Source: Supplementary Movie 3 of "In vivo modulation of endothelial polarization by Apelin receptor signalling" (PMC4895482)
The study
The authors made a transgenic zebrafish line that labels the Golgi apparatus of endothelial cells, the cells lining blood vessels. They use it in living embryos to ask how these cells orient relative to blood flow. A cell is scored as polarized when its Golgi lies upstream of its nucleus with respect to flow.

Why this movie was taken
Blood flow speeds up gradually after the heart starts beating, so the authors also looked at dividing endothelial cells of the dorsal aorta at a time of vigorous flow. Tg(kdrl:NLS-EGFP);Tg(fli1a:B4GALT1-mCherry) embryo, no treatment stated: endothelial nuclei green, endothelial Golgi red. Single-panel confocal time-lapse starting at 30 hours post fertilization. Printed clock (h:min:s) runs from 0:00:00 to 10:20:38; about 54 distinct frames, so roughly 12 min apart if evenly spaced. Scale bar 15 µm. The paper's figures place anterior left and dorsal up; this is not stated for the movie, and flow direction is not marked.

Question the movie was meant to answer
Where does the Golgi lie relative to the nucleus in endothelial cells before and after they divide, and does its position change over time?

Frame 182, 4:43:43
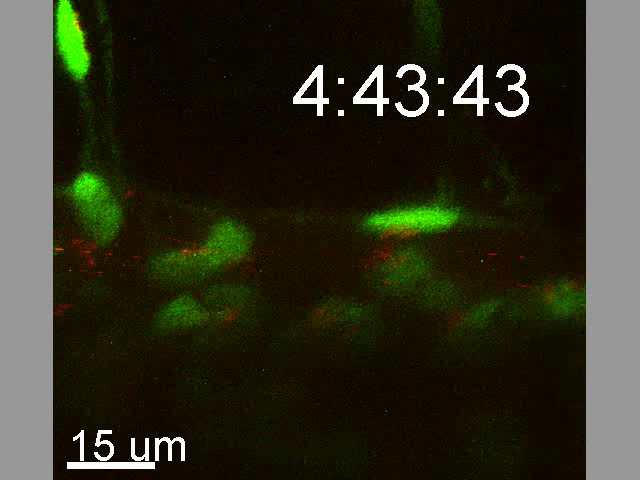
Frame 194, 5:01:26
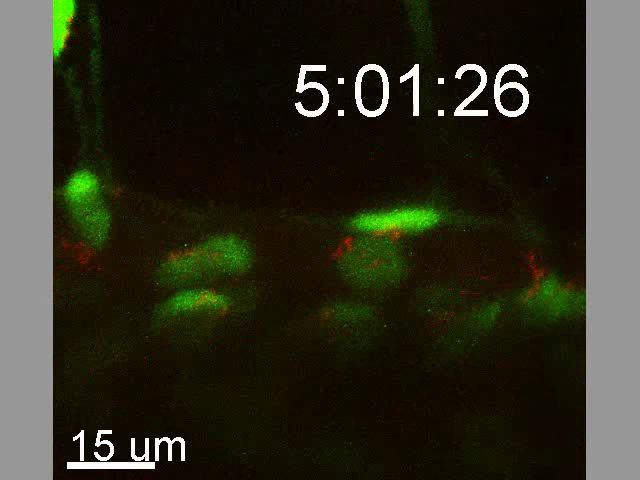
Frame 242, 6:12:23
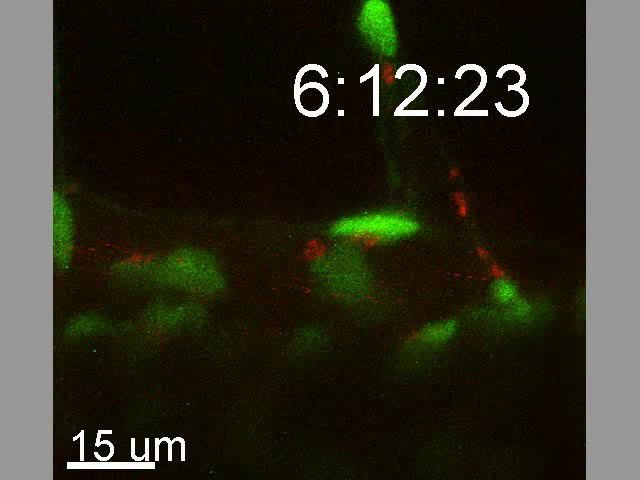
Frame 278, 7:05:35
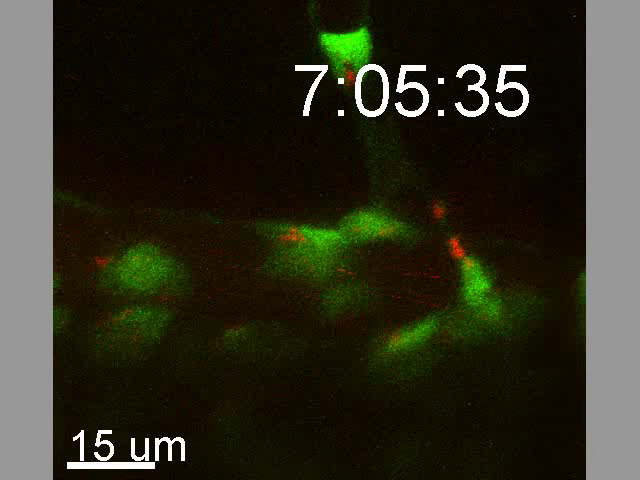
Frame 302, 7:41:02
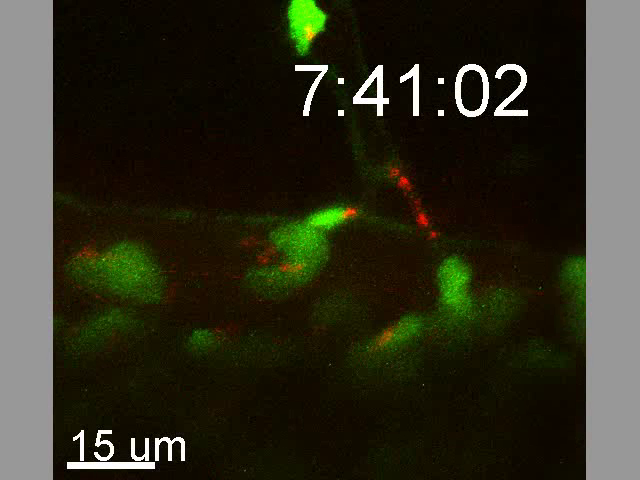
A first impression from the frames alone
The climbing deep cell could be a secondary sprout joining the intersegmental vessel, not an aortic cell turning into it. Seen: a faint diagonal strand appears tailward of the vessel at about 4:26-4:44. A cell from the ventral-tailward cluster extends Golgi up it, and its nucleus reaches the vessel mouth by 10:03. A faint process still trails down toward the ventral cells. Established: at roughly this age, sprouts from the posterior cardinal vein climb and connect to some intersegmental vessels, turning them into veins. Inference: a ventral origin, a separate diagonal path and this timing would fit such a connection. If so, flow in this vessel may change and its polarity should not be scored as arterial. An aortic side-wall cell migrating into the vessel fits as well, because this view lacks depth.

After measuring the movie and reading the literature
Probable vein sprout reaches an intersegmental vessel
In one movie, one cell that starts at floor level of the aorta climbs past it, Golgi first, along a slanted strand that leads to one of the two vessels in view, as normal vein-derived sprouts do at this age, though its origin in the vein was not seen.

What could not be tested comes first. The movie is a projection without depth, the vein is barely imaged, no venous marker is present and flow in the vessel could not be measured. Origin in the vein and an open connection are therefore inferred.

What is seen. One cell climbs, at one of the two intersegmental vessels in view. It starts at the lower edge of the aortic lumen, which I placed from blood-cell streaks (rows 219-297; nucleus at row 297). Its Golgi is compact at 5:01; by 5:37-5:55 it is strung along a slanted strand, the leading spots 15-18 µm above the nucleus centre. The strand is outside the vessel mouth. In the two frames that fitted well it lies 12-14 µm tailward of the vessel near roof level and 6-8 µm away at row 130. A bridge to the vessel appears at 7:41. The nucleus is at the vessel mouth by 10:03, still linked to the floor cells by a strand at about twice background.

What went against it. Only 2 of 11 frames fitted well, and those lines would meet only about 30 µm above the roof, out of the picture. At 6:12 the gap did not narrow over the span measured. The nucleus wavered for four hours before rising. Later paired lines may be two walls of one vessel. The reader's onset of 4:26-4:44 is unsafe because the strand drifts in from the edge.

Judgement. A secondary sprout is the best explanation, about 80%, mainly because the strand stands above the roof outside the vessel mouth, where an aortic wall cell has no obvious route. An aortic cell and an overlapping opposite-side vessel are each about 8%. Whether the vessel becomes a vein is undecided: at least 77.5% of future arteries also connect transiently, and such junctions last about 9 hours in controls.

Elsewhere. None of three other movies shows the whole event. Movie 2 has a compatible Golgi-led climb with its origin out of frame.

Literature. The paper says vein cells migrate dorsally to form venous vessels and labels secondary sprouts. Supplementary Fig. 3e shows this cell unlabelled. PMC6737902 describes the process with the same Golgi line. This is ordinary development. What remains is a caution: the paper's example daughter turns its Golgi at the mouth where the sprout arrives, and the start age is given as both 30 and 36 hpf.

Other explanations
1. Aortic floor or side-wall cell migrating into the vessel: about 8%. For: it starts at aortic floor level and depth is missing. Against: the strand stands above the roof 10 µm or more outside the vessel mouth before the nucleus moves.
2. The strand belongs to the opposite-side intersegmental vessel, overlapping in projection: about 8%. For: extrapolated meeting is about 30 µm above the roof, and no depth. Against: the bridge at 7:41, and the nucleus ends as bright as near-side nuclei (about 100 rising to 230-250), though expression could also explain that.
3. A sprout that touches the vessel and later forms lymphatic precursors: an outcome included in the 80%, not distinguishable here.
4. Drift or frame artefact: about 2%. It explains the apparent onset only, since the nucleus moves relative to the roof.
5. Later paired lines (7:58-10:03, 41-55 px apart) may simply be the two walls of one opened vessel. In the headward vessel, where two walls resolved, they were about 24-30 px apart. I no longer count these lines as evidence for a join.

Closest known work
Nearest: PMC6737902 (opened). Same Golgi line with fli1a:GFP, about 32-54 hpf: secondary sprouts join most segments, form lumenised three-way connections and resolve to artery or vein, with polarity scored in each phase. Nothing general is left as new here; only an unmarked single case in an older movie.
PMC6294260 (opened): vein sprouts connect, then cells migrate upstream and displace arterial cells; with photoconversion.
PMC7904002 (opened): secondary sprouting at 34-40 hpf; three-way connections last about 8.9 h in controls; concerns vash1.
PMC4895482 (source paper, opened): dorsally migrating vein cells form venous vessels; this case is not described.
PMC8205915: seen in search only, not opened.

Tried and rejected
Flow in the joining vessel: 56 streaks, nearly all in the aorta, one hit above the roof that is probably a Golgi spot. Not testable.
Line fits for a meeting point: good in 2 of 11 frames, poor in 1, insufficient in 8.
Paired lines after 7:58 as proof of a join: dropped, since two vessel walls would look the same.
Strand onset: dropped because of drift.
Nuclear brightness as depth or venous marker: cannot separate the two.
Final centroid: merged with the roof nucleus.

